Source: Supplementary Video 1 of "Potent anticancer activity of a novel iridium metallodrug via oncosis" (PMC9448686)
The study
The authors make OncoIr3, a luminescent iridium complex, and test it on cultured cancer cells and in the nematode Caenorhabditis elegans, including a strain with germline tumours.

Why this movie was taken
It belongs to the toxicity tests in wild-type (non-tumour) worms. Animals were exposed, starting as L1 larvae, to the compound for 48 h at 20 °C, then moved to clean NGM agar plates and filmed under a macroscope, whose light serves as a stimulus. Four columns, left to right: DMSO (solvent control), 0.1 mM, 0.5 mM and 2 mM OncoIr3; the red wedge between the rows marks rising concentration. Top row: raw transmitted-light videos, worms dark on a bright field. Bottom row: the same videos transformed to black on white for software analysis, with small printed labels beside the objects. There is no fluorescent marker. Frame interval, duration and scale are not given.

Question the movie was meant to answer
How do worms move after exposure to each concentration, compared with the solvent control?

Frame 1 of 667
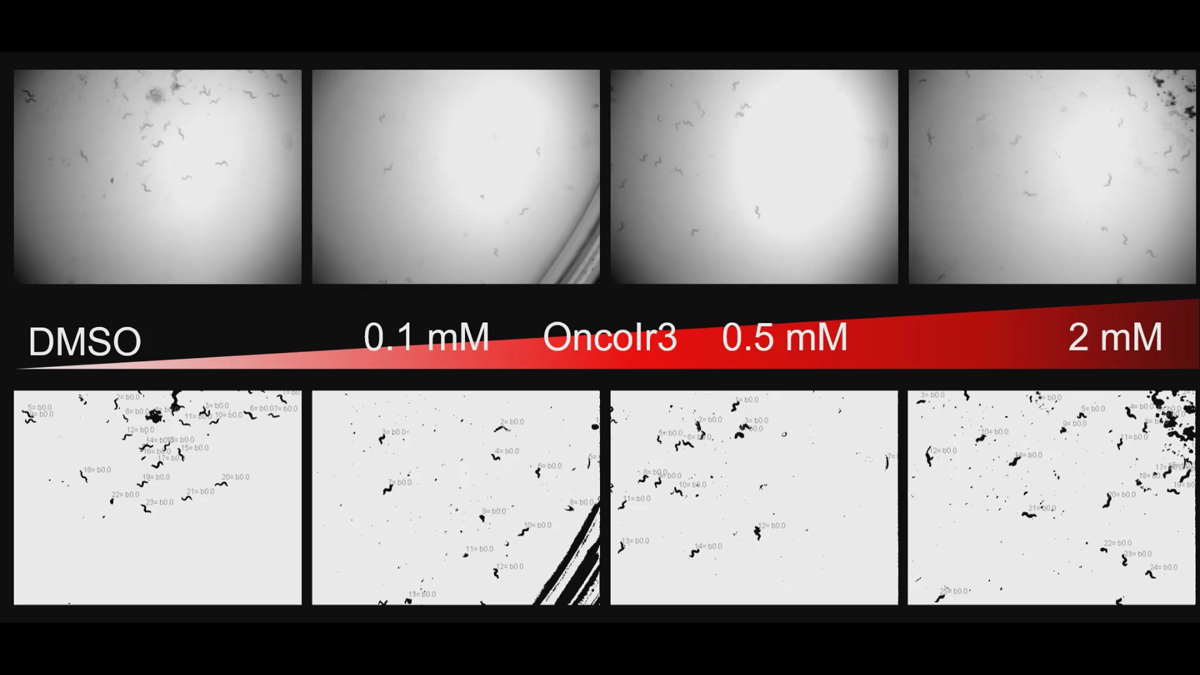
Each panel holds a group of wild-type *C. elegans* lying on agar, and their crawling will report whether 48 h of OncoIr3 has damaged the machinery of movement. A worm crawls by passing bends along its body: excitatory cholinergic motor neurons contract muscle on one side while GABAergic neurons relax the other, and the cuticle and internal pressure supply the elastic resistance. Mitochondria in muscle and neurons supply much of the ATP, so toxicity to nerve, muscle or metabolism could slow or distort the wave. The compound would enter mainly by swallowing, probably less through the cuticle. Exposure from L1 also covers most larval growth; in untreated worms, 48 h at 20 °C reaches about L4. The macroscope light should provoke movement, since worms are known to avoid short-wavelength light through the receptor LITE-1.

At this moment, worms at every dose, including 2 mM, hold curved, often S-shaped postures like those in DMSO, rather than all lying as straight rods, and none of the treated groups looks grossly stunted. Posture in one frame cannot show that they are moving or even alive. The software labels read b0.0, probably bend counts not yet begun. The dark clumps at 2 mM cannot be identified as worms, and some thresholded specks are not animals.

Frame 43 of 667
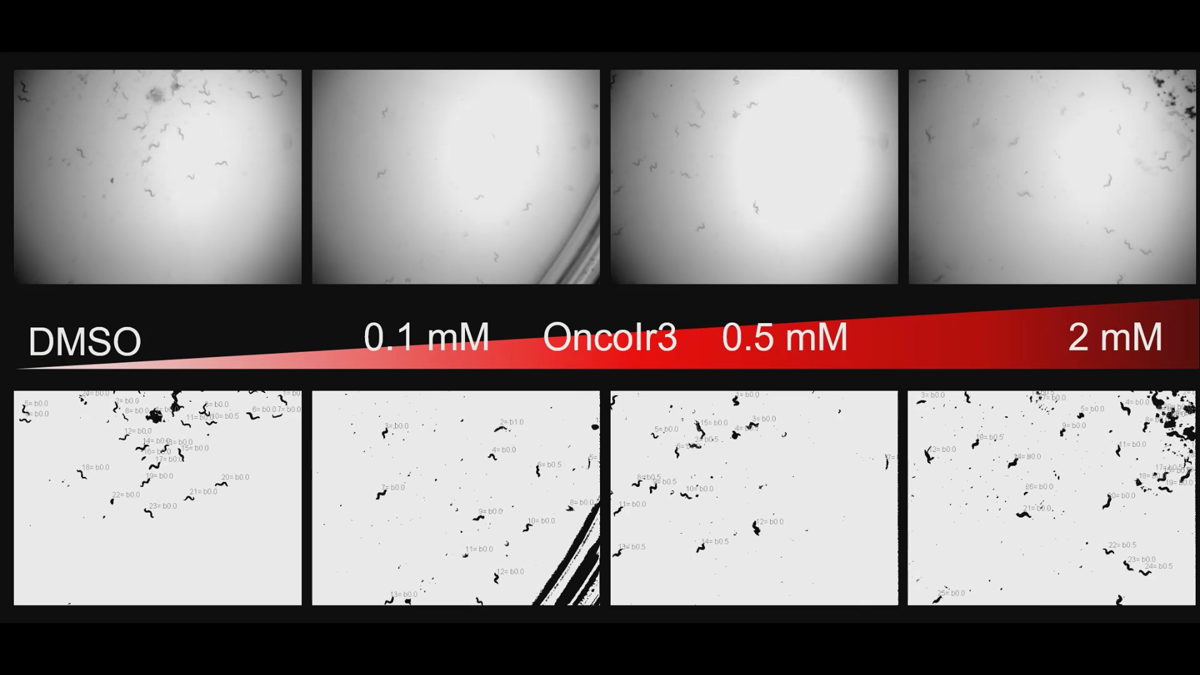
Worms at all four doses are alive and crawling, so 48 h in OncoIr3, even at 2 mM, has not abolished the motor circuit or muscle contraction. Individuals slide forward while keeping their S-shape: typically about a quarter of a body length in DMSO and at 2 mM, and about half at 0.1 and 0.5 mM. Neighbours in the same panel head in different directions, so the animals are propelling themselves rather than drifting with the plate. Keeping the S-shape during travel is what a bending wave passed along the body would produce: each segment follows the track of the one ahead as the agar resists sideways slip.

Some labels have risen to b0.5 or b1.0 in the treated groups, which supports reading them as bend counts. Nearly all in DMSO still read b0.0, with one at b0.5, although control worms also shift, so this early difference is not evidence that the drug speeds movement. One arched object at 0.1 mM reaches b1.0 while staying in place; the raw video shows no clear worm beneath it, so its outline is probably flickering. No dose-dependent slowing is evident yet, but the interval is short.

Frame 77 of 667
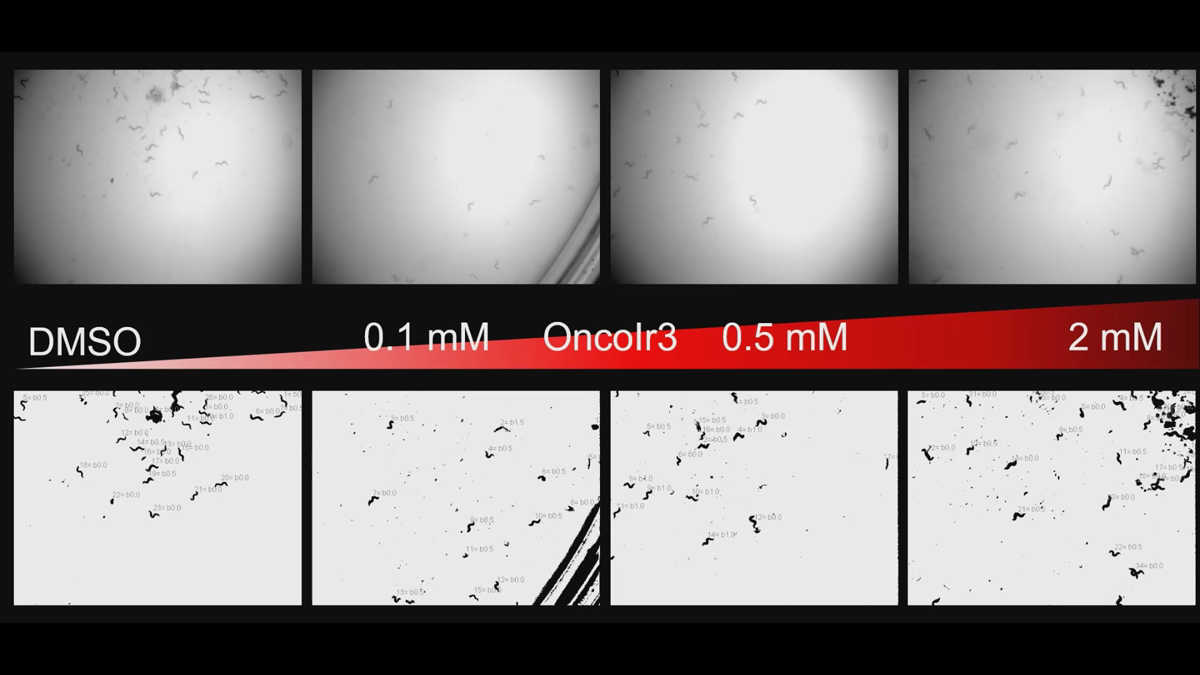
Worms in every group keep crawling with the S-shaped wave, so the motor circuit, muscle and energy supply are sustaining repeated bending rather than a brief twitch. Animals at 0.5 mM advance while their bends travel, and one crawls almost out of view at the edge. At 0.1 mM, one worm goes from an open S to a tightly bent, compact shape and has barely travelled. This is probably a deep reorienting turn, which in untreated worms uses strong contraction along one side and is often part of an escape or search response; a single case cannot be tied to the drug.

At 2 mM, two neighbouring worms come together until their outlines merge, and the label beside them reads b0.0. That is probably the tracker treating the pair as a new object, not paralysis. DMSO worms now also show b0.5 and some higher counts, which weakens the earlier control–treated difference. No dose-dependent slowing is evident yet.

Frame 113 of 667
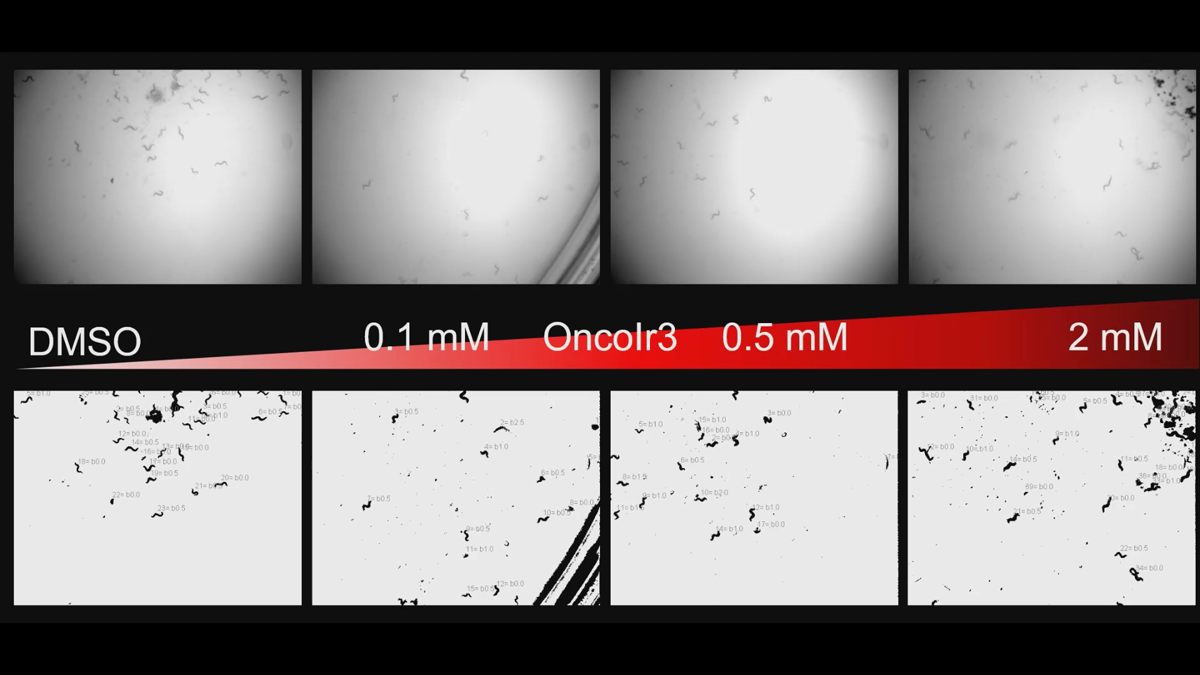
Worms in all groups still pass bends along the body, and those at 0.5 mM typically crawl about half a body length, roughly twice as far as the controls, so nerve and muscle output shows no sign of failing there. One 0.5 mM count climbs from b1.0 to b2.0. Another worm there shortens from an open S into a compact bend, probably a reorienting turn. Most DMSO worms advance only about a quarter of a body length and read b0.0 or b0.5; whether crowding, local surface conditions or chance explains this is unclear, so it is not evidence of drug stimulation.

At 2 mM, the touching pair still encloses a small gap while the two bodies slide across each other, so the b0.0 label is a tracking reset and not paralysis.

At 0.1 mM, the compact worm winds into a closed coil and then begins to open again with its body pointing a new way. That supports a deep reorienting turn, a manoeuvre untreated worms also make spontaneously on bare agar (PMC5030097), although its count stays at b0.5: the counter misses such turns. The arched object reaches b2.5 without travelling, so counts alone cannot measure crawling.

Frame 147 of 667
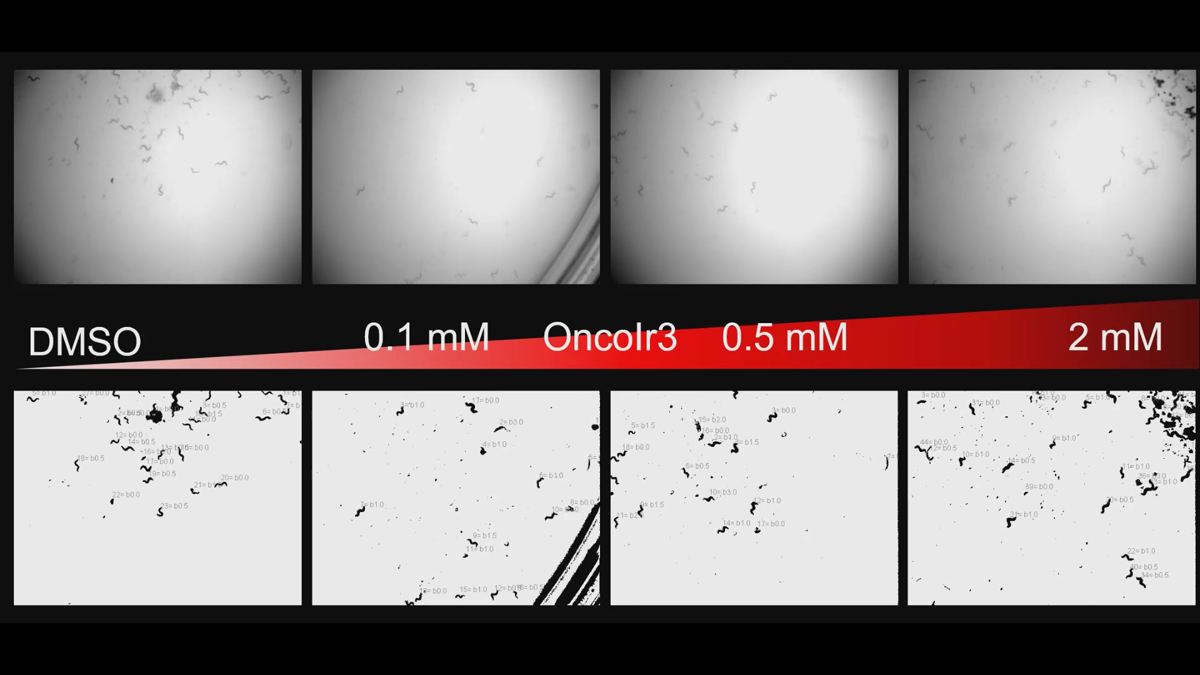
Worms at 0.1 and 0.5 mM recover from tight bends, which shows that the muscle on the shortened side can relax again rather than staying locked in contraction. One compact animal in each group reopens, and at 0.1 mM the worm that had coiled is now an open curve, completing its turn. Relaxation probably reflects the normal alternation of cholinergic excitation and GABAergic inhibition. A second 0.1 mM worm now does the opposite, curling from an open S into a compact coil while its count stays at b1.0, so separate animals are turning at different times.

At 2 mM, the two touching worms separate into distinct outlines, with labels there reading about b0.5, and another worm crawls clear of the stationary C-shape it had overlapped. Both are further evidence against paralysis.

Worms also crawl into view at 0.1 and 0.5 mM and start at b0.0, so a low count can simply mean a newly tracked animal. One 0.5 mM worm rises from b2.0 to b3.0 while advancing, but another, which had crawled about two body lengths from its start, comes to rest. DMSO worms mostly shift and bend nearly in place. No dose-dependent loss of movement is evident.

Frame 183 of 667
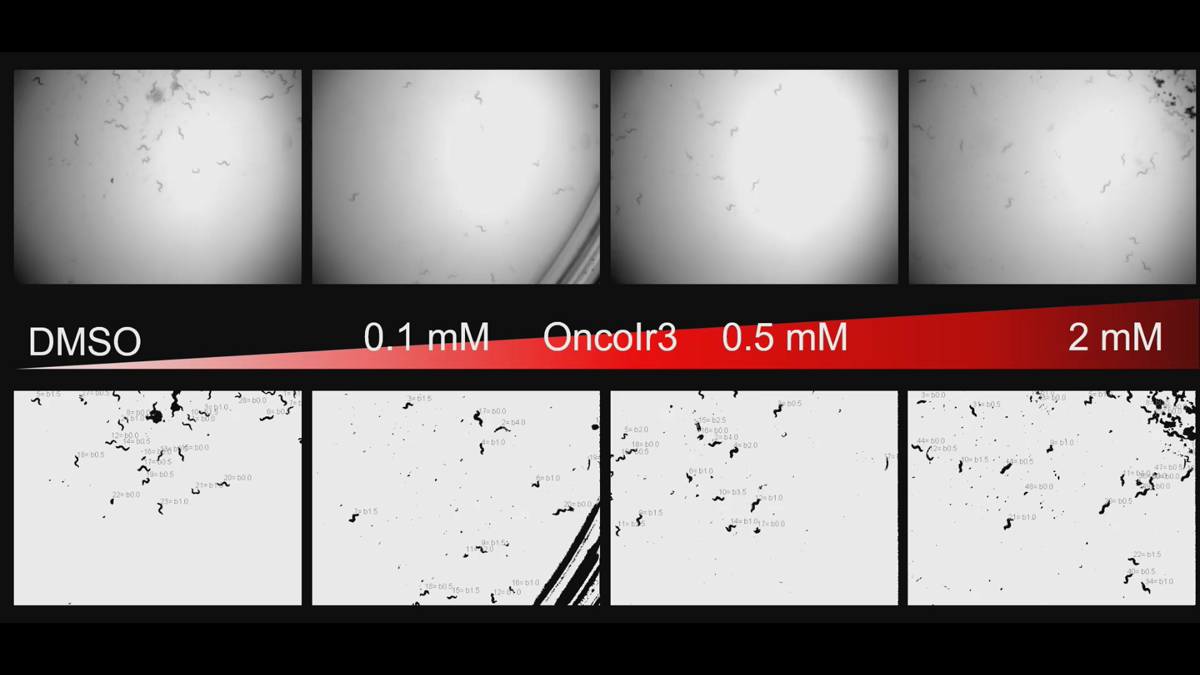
Worms at every dose keep cycling muscle between contraction and relaxation as they crawl. At 0.1 mM, the animal that had just coiled now lengthens into an open shape lying at a new angle. Its muscle can therefore relax, and the change of heading identifies the coil as a reorienting turn, although its count stays at b1.0.

Two other 0.1 mM worms show what the counts miss. One crawls forward yet still reads b0.0, and another reaches a stationary object near the plate edge, where the merged outline restarts as b0.0, again a tracking reset. The arched object climbs to b4.0 without travelling.

At 0.5 mM, worms typically advance about half a body length in S-shape, with small count gains (b0.5 to b1.0, b3.0 to b3.5). At 2 mM, the formerly touching pair and nearby worms keep reshaping, reaching about b0.5 to b1.5, and the group's typical advance is about two-fifths of a body length, so motor output persists at the top dose. DMSO animals advance less, about a quarter of a body length, with several reaching b1.0. No dose-dependent slowing is evident.

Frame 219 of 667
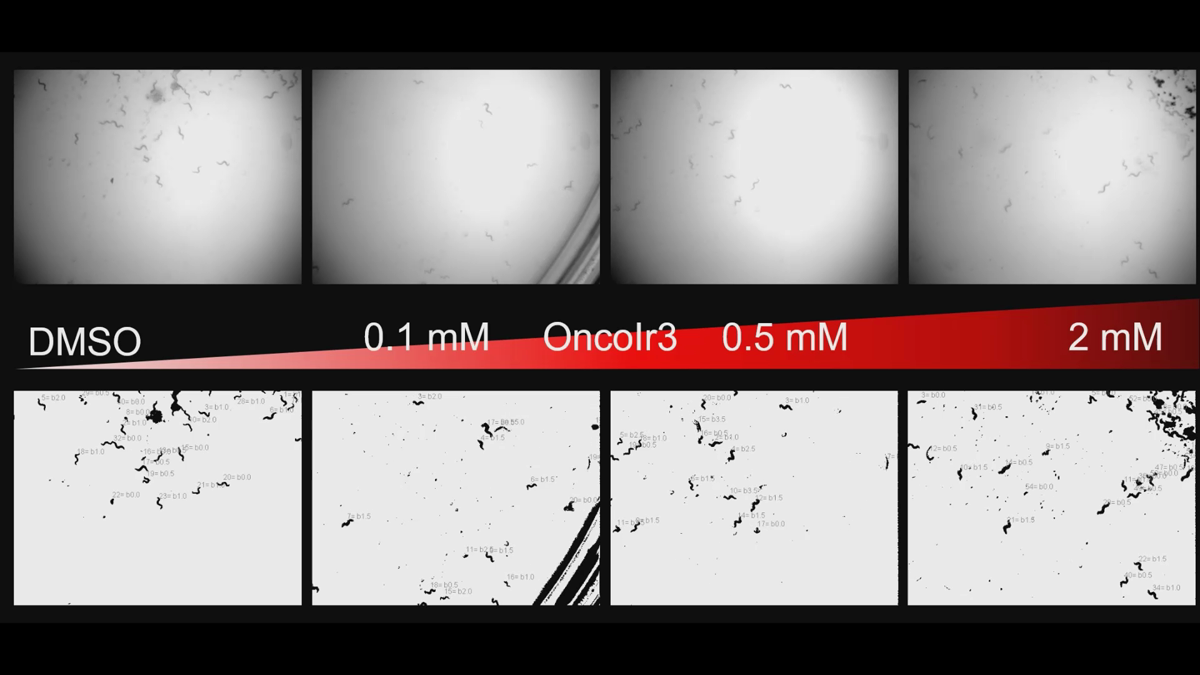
Worms in all four groups keep generating bends at a modest pace, so excitation and relaxation of body-wall muscle still alternate after exposure, including at 2 mM. At 0.5 mM, one animal reshapes from a compact bend into an open S as its count goes from b1.0 to b1.5, and several neighbours gain about half a bend to one bend. Two 0.1 mM worms also rise from b1.0 to b1.5. A DMSO worm advances slightly and reaches b2.0, so control animals are not confined to bending in place.

At 0.1 mM, the worm beside the plate edge shortens from a stretched S into a compact shape while still reading b0.0. It is probably turning where the edge obstructs it, although an outline shared with a stationary object could exaggerate the change. At 2 mM, worms typically move about a third of a body length, and two that had touched draw further apart. Controls move less over this interval, about an eighth of a body length, so the top dose shows no slowing relative to solvent.

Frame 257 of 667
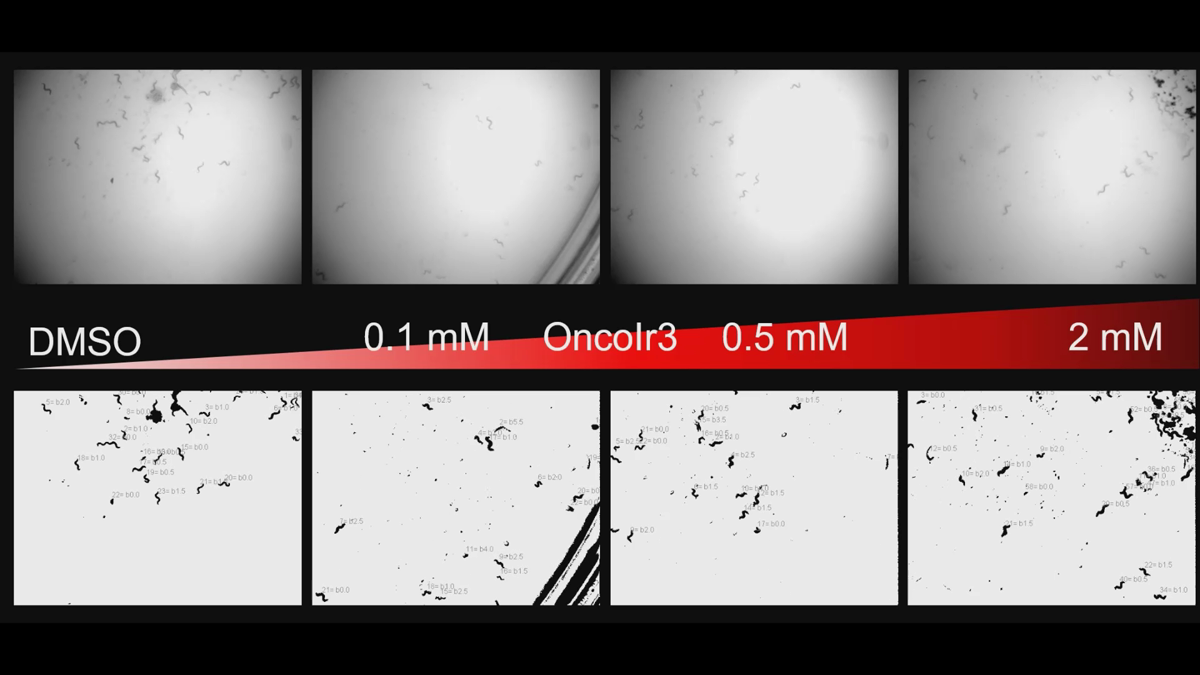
Worms exposed to OncoIr3 still switch between deep bends and forward travel, so the neurons and muscle that reshape the body remain usable. At 0.1 mM, the compact animal beside the plate edge reopens into an S, showing that its shortened muscle relaxes again. This supports a transient turn rather than locked contraction, although the edge still confuses the tracker, which keeps reading b0.0. Another worm enters this field, and tracked neighbours gain about half a bend to one bend.

At 0.5 mM, one worm crawls out of view while another follows toward the same side, its count rising from b1.5 to b2.0. A third reaches b4.0 as it approaches a neighbour. Two close animals restart at b0.0 while still changing shape, again a tracking reset.

At 2 mM, several worms shift and rebend, and the trio far from the dark clumps moves a fraction of a body length. DMSO animals also mostly make small shifts, one reaching b1.5. There is still no clear dose-dependent slowing.

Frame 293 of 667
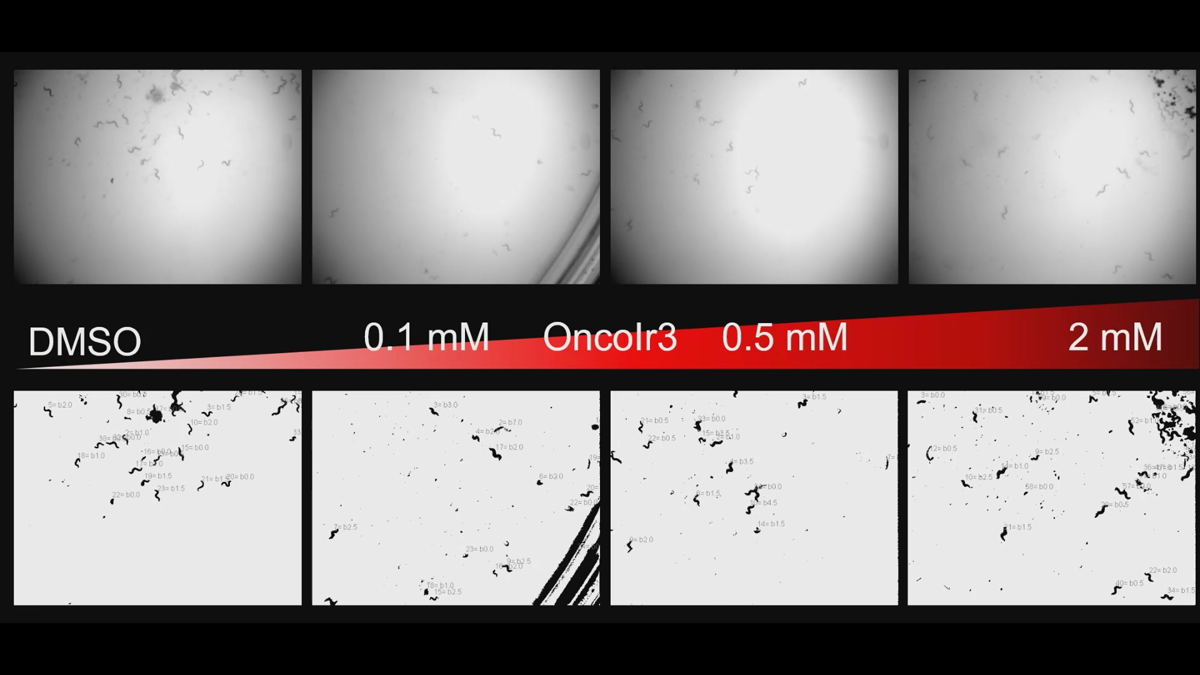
Worms in every group keep alternating contraction and relaxation along the body, so motor output is still sustained at 2 mM. There, several animals rebend, readable counts rise by about half a bend, and the typical shift is about a third of a body length, slightly more than the quarter in DMSO.

Lower-dose worms travel further, typically about half a body length. At 0.1 mM, the thick worm that lay beside the arched object crawls away as its count goes from b1.0 to b2.0, and another leaves the field. The arched object stays put yet climbs from b5.5 to b7.0, the fastest count here, so its number is probably outline flicker. A worm nearer the plate edge coils from an open S into a compact shape, staying at b2.0. It is probably starting a deep turn, which the count again misses.

At 0.5 mM, one animal goes from b2.5 to b3.5, while two neighbours in a cluster meet and their outlines merge. Labels b0.0 and b4.5 then appear on the group, and b1.5 jumps to a stationary object, so identities have been swapped rather than bending having suddenly changed. No consistent slowing relative to controls appears.

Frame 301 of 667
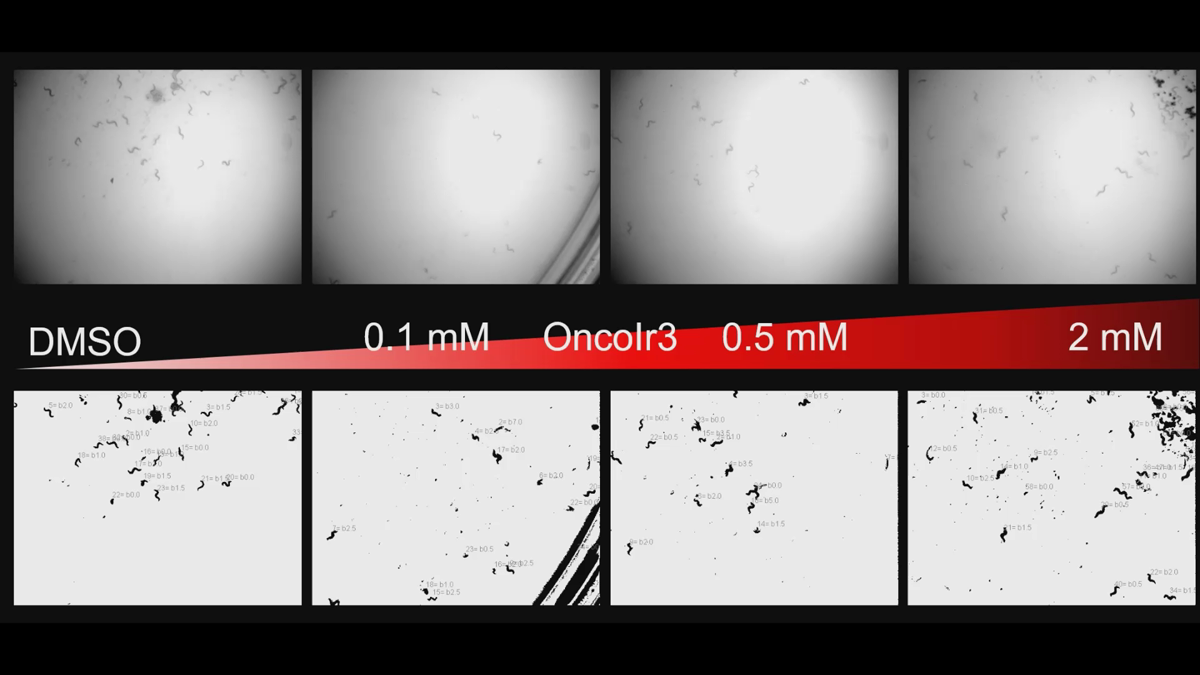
Worms barely change over this short interval, which catches them within part of a bending cycle rather than completing much travel. At 0.5 mM, one animal goes from b1.5 to b2.0 as its S-shape shifts and it advances only slightly. That fits a single switch in which side of the body is contracting, as excitation and inhibition alternate between the two muscle sides. A nearby worm also slides forward a little while keeping its bends, and the two clustered animals remain close together, reshaping slightly.

At 0.1 mM, the worm that crawled away from the arched object changes posture slightly but stays at b2.0. A small object near the plate edge rises to b0.5 without clear travel, so that count is weak evidence of locomotion.

DMSO and 2 mM worms make only slight shifts. Such brief stillness occurs in controls too, so it does not indicate paralysis at the top dose, and the interval is too short to compare speeds.

